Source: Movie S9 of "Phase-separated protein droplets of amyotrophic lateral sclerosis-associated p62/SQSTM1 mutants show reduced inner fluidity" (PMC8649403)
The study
P62 is an adaptor protein for selective autophagy that gathers into bodies in cells with ubiquitinated proteins. The authors compare wild-type p62 with mutants, most of them linked to ALS, frontotemporal degeneration or Paget's disease, that are changed in or near the regions that bind LC3 and KEAP1. They test binding, NRF2 activation, breakdown by autophagy, and the physical state of the p62 bodies.

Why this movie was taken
It is one of ten time-lapse movies (S1-S10), one per p62 version. This one shows the W338A L341A double mutant, changed in the LC3-interacting region and not listed as a disease mutation. The text describes GFP-tagged p62 induced with doxycycline for 48 h in human Huh-1 cells lacking their own p62. Single greyscale panel: white is GFP-p62 signal; no other structure is labelled. The printed clock runs from 0 min to 2 h 59 min; the frame interval is not stated. Scale bar 10 µm.

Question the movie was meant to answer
How do the p62-positive structures behave over time in living cells, in shape, position and contact with one another, and is this what would be expected of liquid or of solid bodies?

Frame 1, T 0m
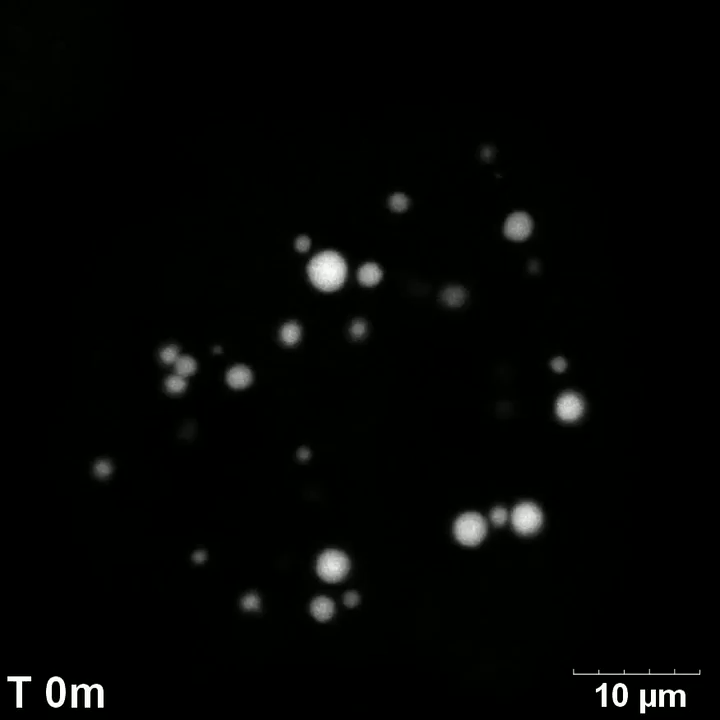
The cell has gathered most of its GFP-p62 into roughly two dozen separate cytoplasmic bodies, leaving very little signal between them. From other work, p62 chains itself into filaments through its PB1 domain and binds ubiquitinated proteins through its UBA domain. Many such weak contacts make it condense, and the LC3-interacting region then ties the condensate to the forming autophagosome membrane for breakdown. W338A L341A removes the key hydrophobic contacts of that region, so these bodies should be poorly cleared and may accumulate, though condensation itself should not need LC3.

The bodies are nearly all round, from about 1 to 3 µm across, as expected if surface tension shapes them. Roundness alone does not prove liquidity, because a droplet can harden and stay round. The dimmer, blurred ones probably lie out of focus. The body-free area in the middle of the ring of bodies is probably the nucleus, which is unlabelled.

The real test is contact. Three bodies at one side of the cell already touch yet keep separate outlines, and a small one sits between two large ones. Liquid bodies should merge and round up within minutes; solid ones should stay stuck together as clusters.

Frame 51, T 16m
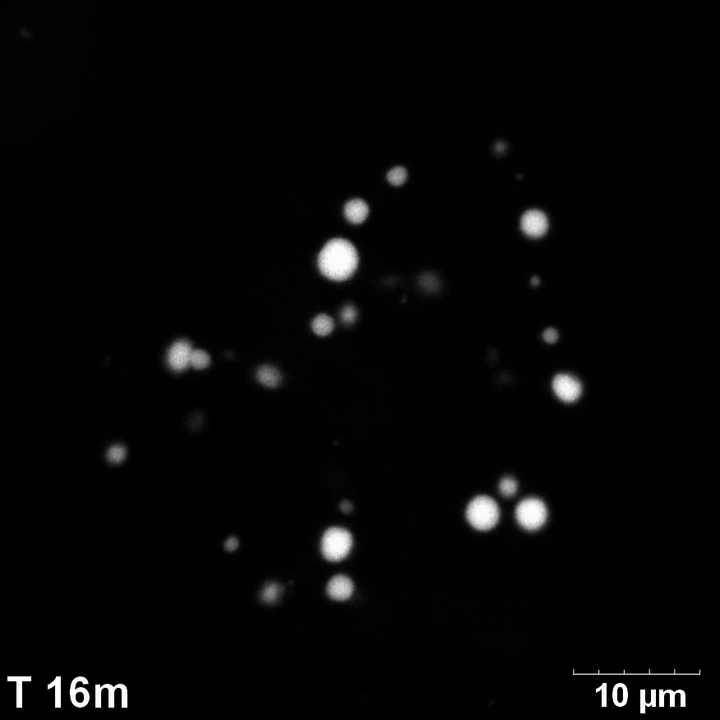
The p62 bodies are now behaving like viscous liquid droplets. A small body touching the largest one appears as a shoulder at about 5 min, and by about 10 min its outline is gone and a single, nearly round body remains. Surface tension pulling p62 into one shape, as PB1 and ubiquitin contacts break and re-form, would explain this. Two of the three touching bodies also join, first as an elongated pair at about 10 min and now as one larger, only slightly oval body, so the separate outlines noted earlier did not mean they were solid. The third still abuts it unmerged.

Contact does not always end in fusion. The small body slips out from between the two large ones, and two mid-sized bodies overlap at about 13 min, then part; they may lie at different depths. Bodies shift by a few micrometres, probably carried by cytoplasmic motion. This fluidity fits the idea that LC3 binding is not needed to keep p62 liquid.

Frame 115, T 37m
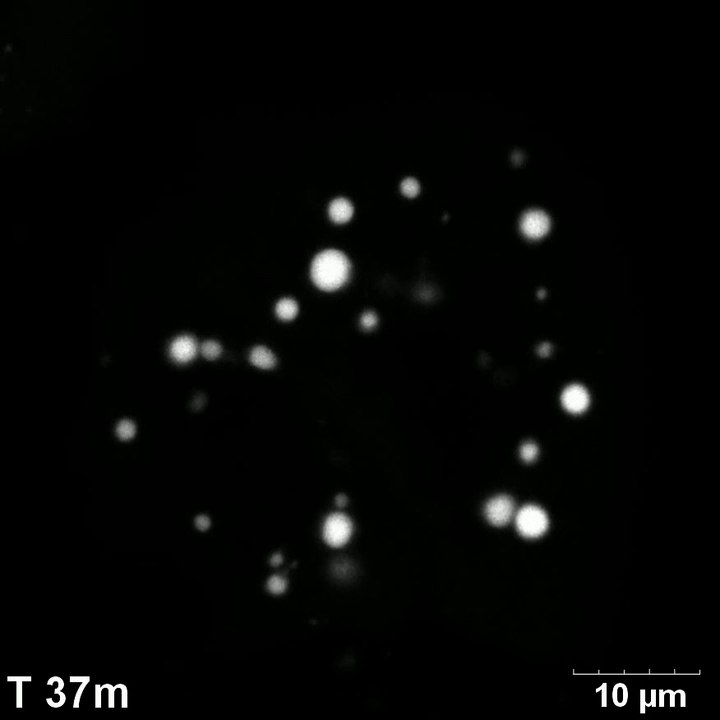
The p62 bodies mostly drift and meet without merging in this interval, but their shapes still relax like those of viscous droplets. The body formed by the earlier fusion has become nearly round, and so has a slightly oval one on the opposite side of the cell, as expected if surface tension is still pulling p62 inward.

Meeting is not enough for fusion. The third body of the earlier trio separates from its fused neighbour. Two large bodies come together by about 23 min and keep distinct outlines through 37 min, while the small body beside them moves away. One of this pair then dims, probably by leaving the focal plane, so they may overlap at different depths rather than truly touch. Another body swings close to the largest one at about 34 min and parts again.

Such free separation argues against sticky, solid aggregates, though two bodies stay slightly elongated, perhaps held by unseen neighbours or membranes. No clear loss of bodies is visible; a fading one near the cell's lower edge blurs, suggesting defocus rather than breakdown.

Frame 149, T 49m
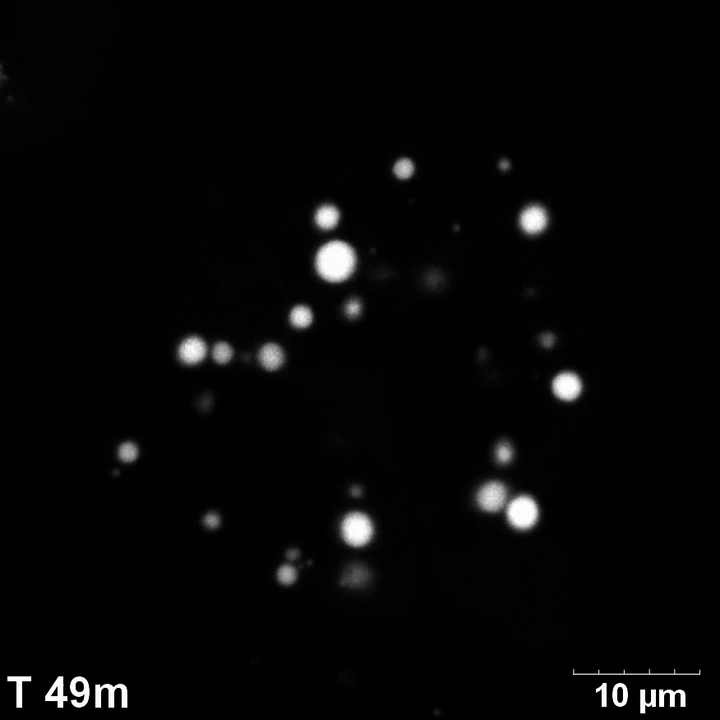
The cell's p62 bodies do not fuse in this interval, but one shows slow, liquid-like shape recovery. A slightly oval body on the left flank looks round by about 45 min and stays so, as expected if surface tension reshapes p62 while its contacts exchange. It could instead have turned end-on. The other oval body, at the lower side of the nuclear area, remains slightly elongated.

The two large bodies stay side by side with separate outlines, now for some 26 minutes. This is far longer than the earlier fusions took, so they probably lie at different depths, which fits the blurred edge of the dimmer one, or something thin keeps them apart. Slower fusion of stiffer bodies cannot be excluded.

A small body nears the largest at about 47 min without merging. Many neighbours shift together by about 1 µm, suggesting shared cytoplasmic or whole-cell motion. One small body on the right flank fades, but a trace remains, so defocus is likelier than breakdown.

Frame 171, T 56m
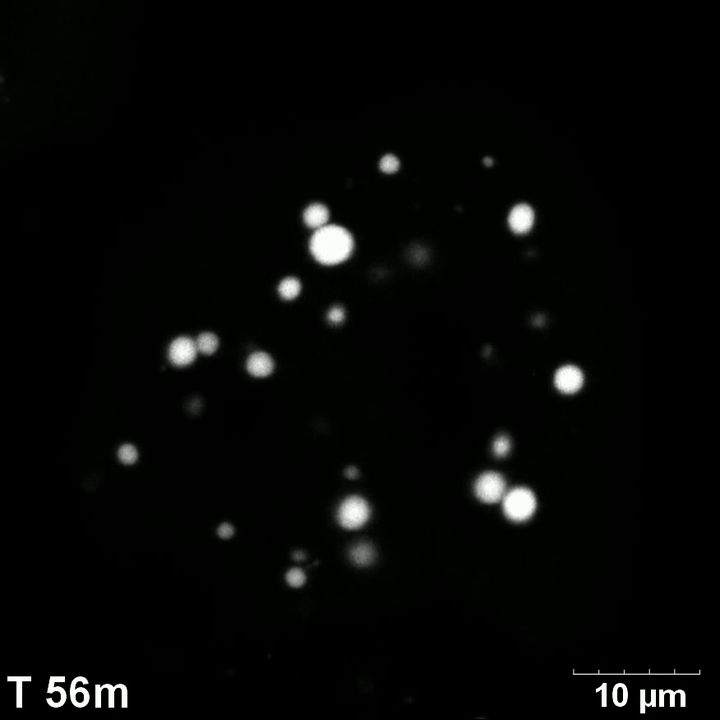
The p62 bodies are pressed and moved against one another without fusing, and two of them change outline as soft droplets could. The largest body closes on its upper neighbour by about 52 min and then looks slightly flattened, wider than tall. A round body on the upper right flank becomes oval from about 51 min and stays so. Crowding organelles or cytoskeletal forces probably squeeze them against p62's surface tension, although a rigid, uneven body turning could look similar.

The two large side-by-side bodies swivel around each other and back, still paired and distinct after about 33 minutes. The dimmer one is now brighter and sharper, so the earlier depth explanation is weaker; a thin barrier or slow coalescence becomes more plausible. Another pair on the left flank closes to apparent contact, also unmerged.

A blurred body near the lower edge brightens again, supporting defocus rather than breakdown.

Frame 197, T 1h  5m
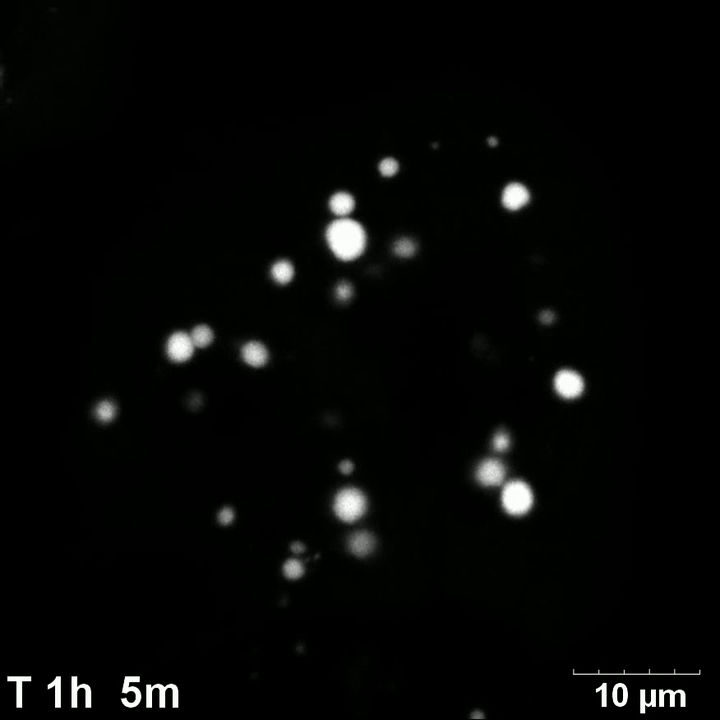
The p62 bodies keep deforming and recovering without fusing, as soft droplets pushed by their surroundings would. The body on the upper right flank, oval at 56 min, is nearly round by about 1 h 0 min. This favours a passing squeeze released by p62's surface tension, although an uneven body turning end-on could look alike. The largest body changes from slightly wider than tall to slightly taller than wide while its upper neighbour swings from its upper left to directly above it. Changing pressure or simple rotation could produce this.

These two have stayed close for some 13 minutes without merging, and the left-flank pair also stays distinct. The two large side-by-side bodies are pressed together for most of the interval and swing about 0.4 µm apart only in its last minute or two, no wider than in their earlier brief partings. They jostle rather than let go, so slow coalescence is neither supported nor excluded. The dimmer one fades again, so a depth difference remains possible, as does a thin barrier.

A small body on the outer left flank travels about 3.5 µm, more than its neighbours, suggesting local transport or flow. No clear breakdown is visible.

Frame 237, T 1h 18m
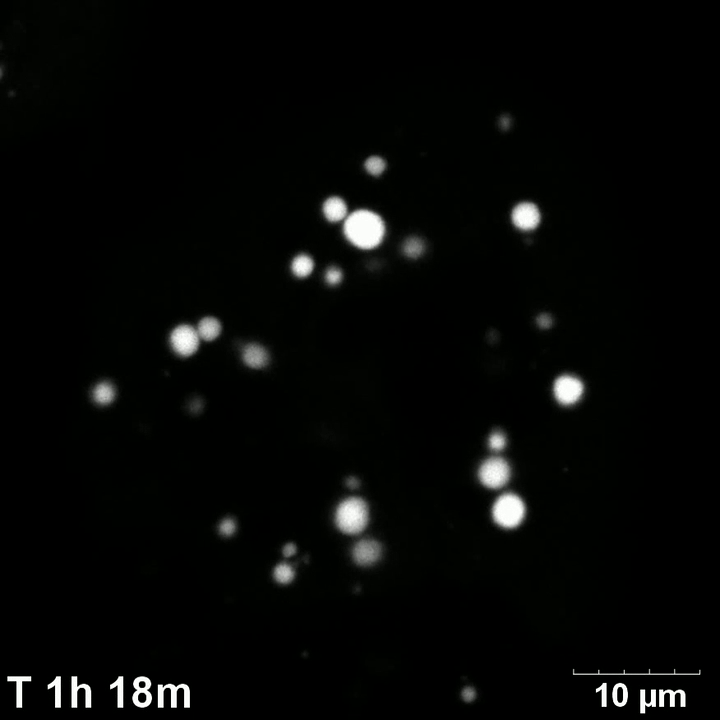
The largest p62 body gives the clearest sign of fluidity since the early fusions: it bulges and then rounds up again. By about 1 h 7 min it draws out on the side facing the nuclear area, by 1 h 11 min it has a distinct shoulder there, and by 1 h 18 min it is nearly round. Surface tension erasing a deformation within about 7 minutes suits a viscous droplet. A dim, out-of-focus p62 body lies beside the bulge, but it is still there once the outline has recovered, so it did not merge. A push from that body or an unseen organelle is possible; another body merging from a different depth cannot be excluded.

Its upper neighbour swings to the upper left, still unfused after some 26 minutes. Two smaller bodies below it come into apparent contact by about 1 h 14 to 1 h 16 min, then part, so they do not stick. On the lower right flank, the two large side-by-side bodies and the small one above them line up as a chain with separate outlines. The dimmer of the two, now the middle one, sharpens as it probably enters focus, and the gap below it opens from near contact to about 0.7 µm. Fluid bodies that stay apart point to a barrier or depth offset. No clear breakdown is visible.

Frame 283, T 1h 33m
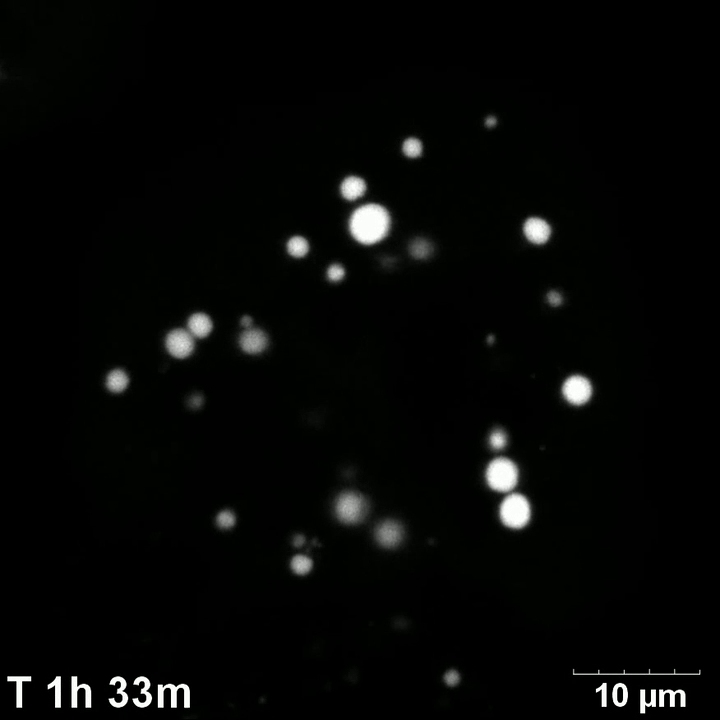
The p62 bodies stay mobile and reshapeable but complete no fusion. In the chain on the lower right flank, the lowest body moves hard against the middle one by 1 h 21 min and becomes taller than wide, most clearly at about 1 h 23 min, and it is still slightly oval now. The middle one dims around then, so overlap at different depths was possible; by 1 h 33 min both are bright and sharp, yet a thin dark gap separates them. That weakens a pure depth explanation and favours something thin between them, such as an unlabelled membrane, though slow or impeded coalescence remains possible.

The largest body's upper neighbour swings back above it and a gap opens after some 41 minutes of closeness. Two smaller bodies below it touch again at about 1 h 31 min and part within about two minutes, so p62 surfaces do not simply glue together.

The pair below the nuclear area separates further while one dims and blurs, suggesting defocus rather than breakdown. A small body appearing beside a left-flank body by 1 h 28 min probably entered focus.

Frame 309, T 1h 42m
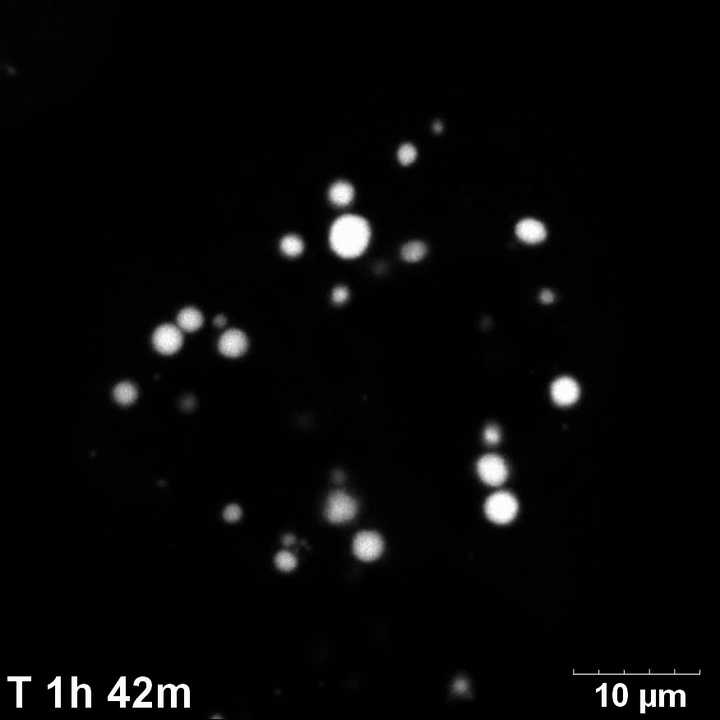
The p62 bodies still behave as deformable, unglued droplets, and none fuse. In the lower right chain, the lowest body, upright and oval at 1 h 33 min, is nearly round by 1 h 42 min, while the middle one becomes slightly oval. Recovery suits surface tension after a squeeze, though rotation is possible. The two are no longer pressed together: the dark gap between them widens from about 0.2 µm at 1 h 36 min to roughly 0.6–0.8 µm by 1 h 42 min. The lowest body therefore rounds as its neighbour backs away, and their contact leaves no p62 bridge, so a barrier or depth offset remains likely.

The upper right flank body stretches again, clearly oval by about 1 h 38 min and still so, with no p62 neighbour touching it; an unlabelled organelle or cytoskeletal force probably deforms it, or it is an uneven body turning. The largest becomes slightly squared and taller, also without p62 contact.

Below the nuclear area, one blurred body regains brightness and a sharp edge, supporting defocus over breakdown. A small body at the cell's top moves back and forth, ending about 4 µm nearer its neighbour, more than others shift, suggesting local transport or flow.

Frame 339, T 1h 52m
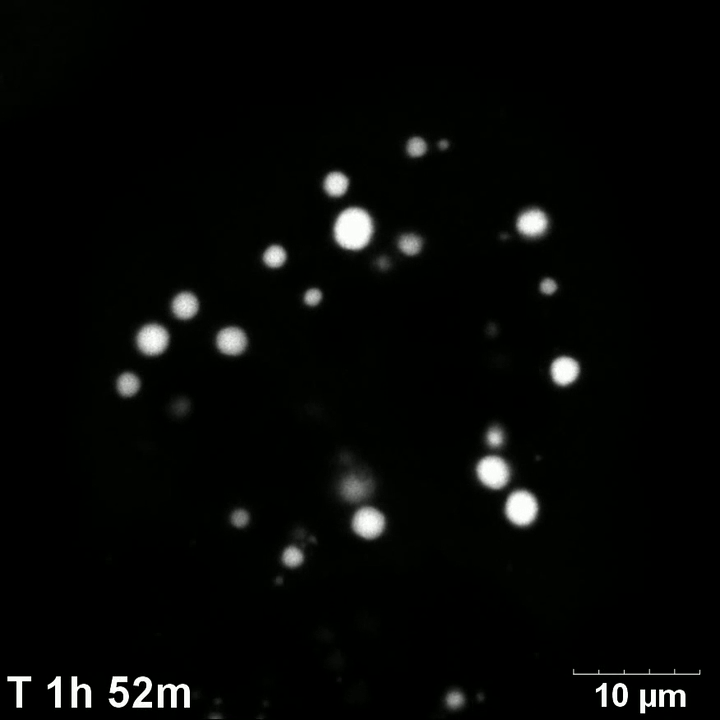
A small p62 body fuses with a larger one on the left flank, so the mutant p62 is still liquid at this stage. It lies between the left-flank bodies, touches the upper one by about 1 h 44 min, and remains attached as a bud. The bud shrinks to a pointed bulge by about 1 h 46 min and is gone by about 1 h 48 min, leaving one round body. A bud that flattens into its partner over some three minutes fits surface tension drawing p62 in, and loss of focus would not produce it. The small body adds too little to change its partner's size clearly.

Elsewhere, bodies let go of long-held neighbours, so they do not stick like solid aggregates. In the lower right chain, the lowest body swings outward around the middle one and the gap grows to over 1 µm by about 1 h 48 min. No p62 bridge stretches between them, which favours an unlabelled barrier or a depth offset over slow coalescence. On the left flank, the upper body and its outer neighbour also part, to a gap of more than 1 µm.

The upper right body keeps its oval shape until about 1 h 50 min, then looks rounder. Surface tension may be restoring it, but its edge also softens, so a shift in focus or a turn could explain this. Below the nuclear area, one body blurs as its lower neighbour dims and recovers, suggesting movement in depth rather than breakdown.

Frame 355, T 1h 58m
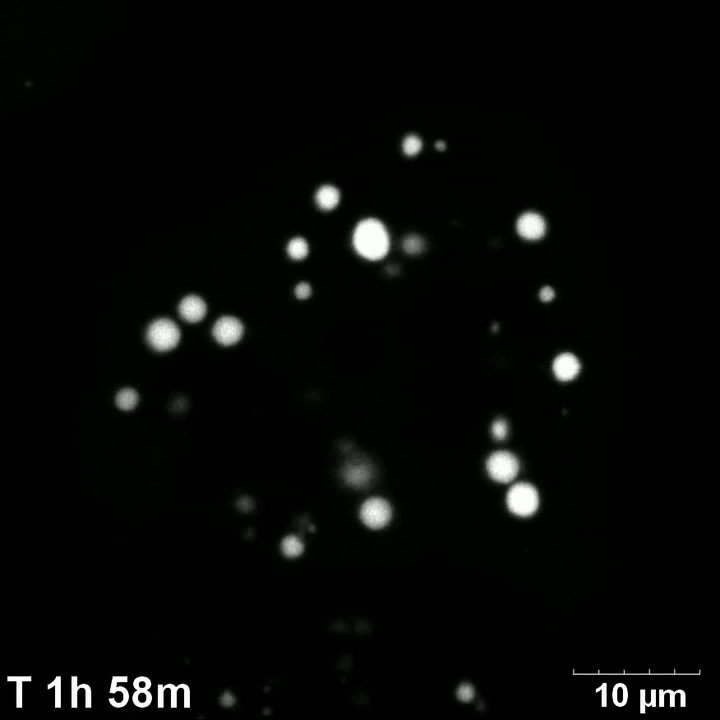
The p62 bodies regroup without fusing, so letting go of a neighbour is reversible. In the lower right chain, the lowest body swings back almost against the middle one, and the left-flank pair that had parted closes again to a gap of well under 1 µm. Shared cytoplasmic motion or tethering to a common unlabelled structure probably brings them together; p62 adhesion alone would not explain the parting.

Surface tension still appears to win when pressure eases: the upper right body is now round with a sharp edge, so the defocus explanation raised at 1 h 52 min looks less likely, though a turn remains possible. The lowest chain body also rounds up. The largest body instead narrows into a tilted oval from about 1 h 56 min as it moves roughly 1.5 µm, ending about 1 µm farther from its upper neighbour. No in-focus p62 body touches it, so unlabelled structures perhaps squeeze or drag it.

A small body beside the nuclear area nearly fades by about 1 h 54 min and returns within two minutes, which fits movement in depth, not breakdown.

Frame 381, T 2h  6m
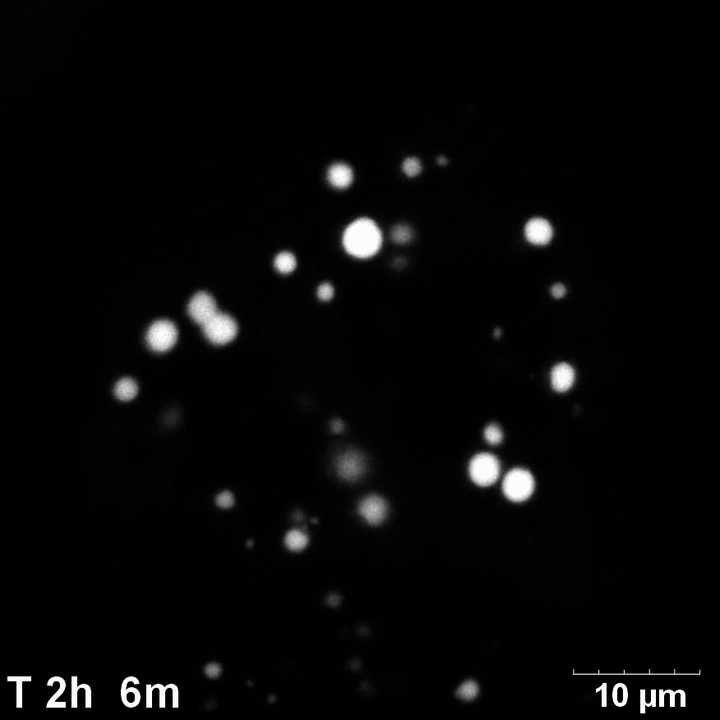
Two p62 bodies on the left flank may now be starting to coalesce, the largest candidate for fusion since the opening minutes. The upper body, which took up a small body at about 1 h 45 min, briefly presses against its outer neighbour at about 1 h 59 min, leaves it by 2 h 2 min, and meets the inner one by about 2 h 3 min. The upper body becomes oval on contact, and by 2 h 6 min bright GFP-p62 signal joins the two across a waist with no dark gap. A liquid neck would look like this, but overlap at different depths would too, and only rounding into one body would settle it.

The largest body, a tilted oval at 1 h 58 min, is almost round by 2 h 6 min with no p62 partner, consistent with surface tension restoring it after a squeeze, or with a turn. A mid right-flank body meanwhile becomes oval, also without p62 contact, so unlabelled structures probably press on it.

In the lower right chain, the lowest body swings around the middle one but stays separate, so closeness alone still does not ensure fusion.

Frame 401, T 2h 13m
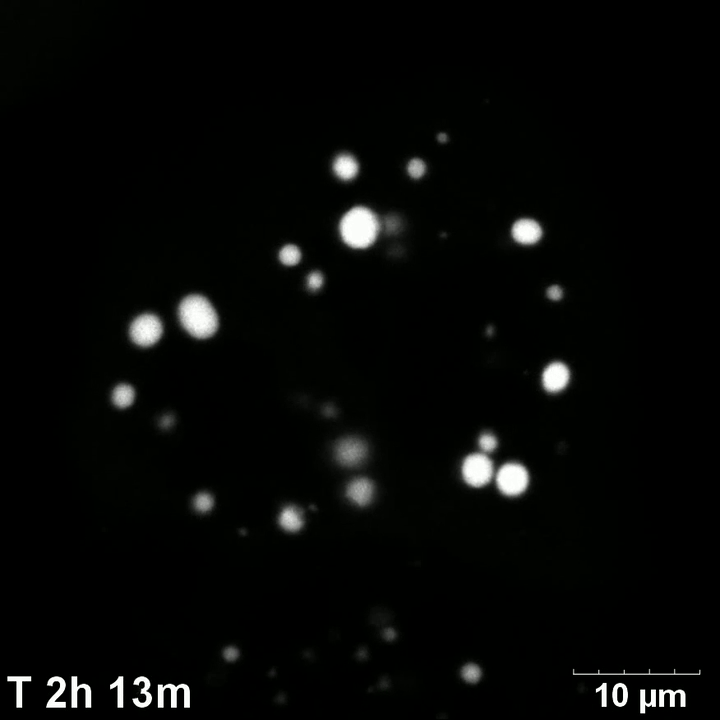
Two left-flank p62 bodies are fusing, so the mutant p62 is still liquid enough to coalesce after two hours. The waist seen at 2 h 6 min is still visible at 2 h 8 min, fills by about 2 h 9 to 2 h 10 min, and leaves one smooth oval by 2 h 13 min. As p62's contacts exchange, surface tension probably drives material into the neck and shortens the pair from nearly 5 µm to about 3.6 µm. The product's size roughly matches the two volumes combined, making overlap at different depths unlikely, though rounding is unfinished. Taking minutes suggests a viscous liquid.

A second, smaller fusion probably happens near the lower edge of the nuclear area. A dim, blurred companion settles onto the body there, the join between them brightens by about 2 h 11 min, and by 2 h 13 min one larger body remains. The combined p62 signal is kept rather than lost, which favours uptake over breakdown or defocus, although the companion's blur leaves some doubt.

The outer left neighbour stays separate, two small bodies near the largest close in by 2 h 12 min without merging, and the lower right trio remains distinct. Barriers or depth offsets explain these better than general hardening. The upper right body stretches sideways without a p62 partner, probably squeezed by unlabelled structures, or turning.

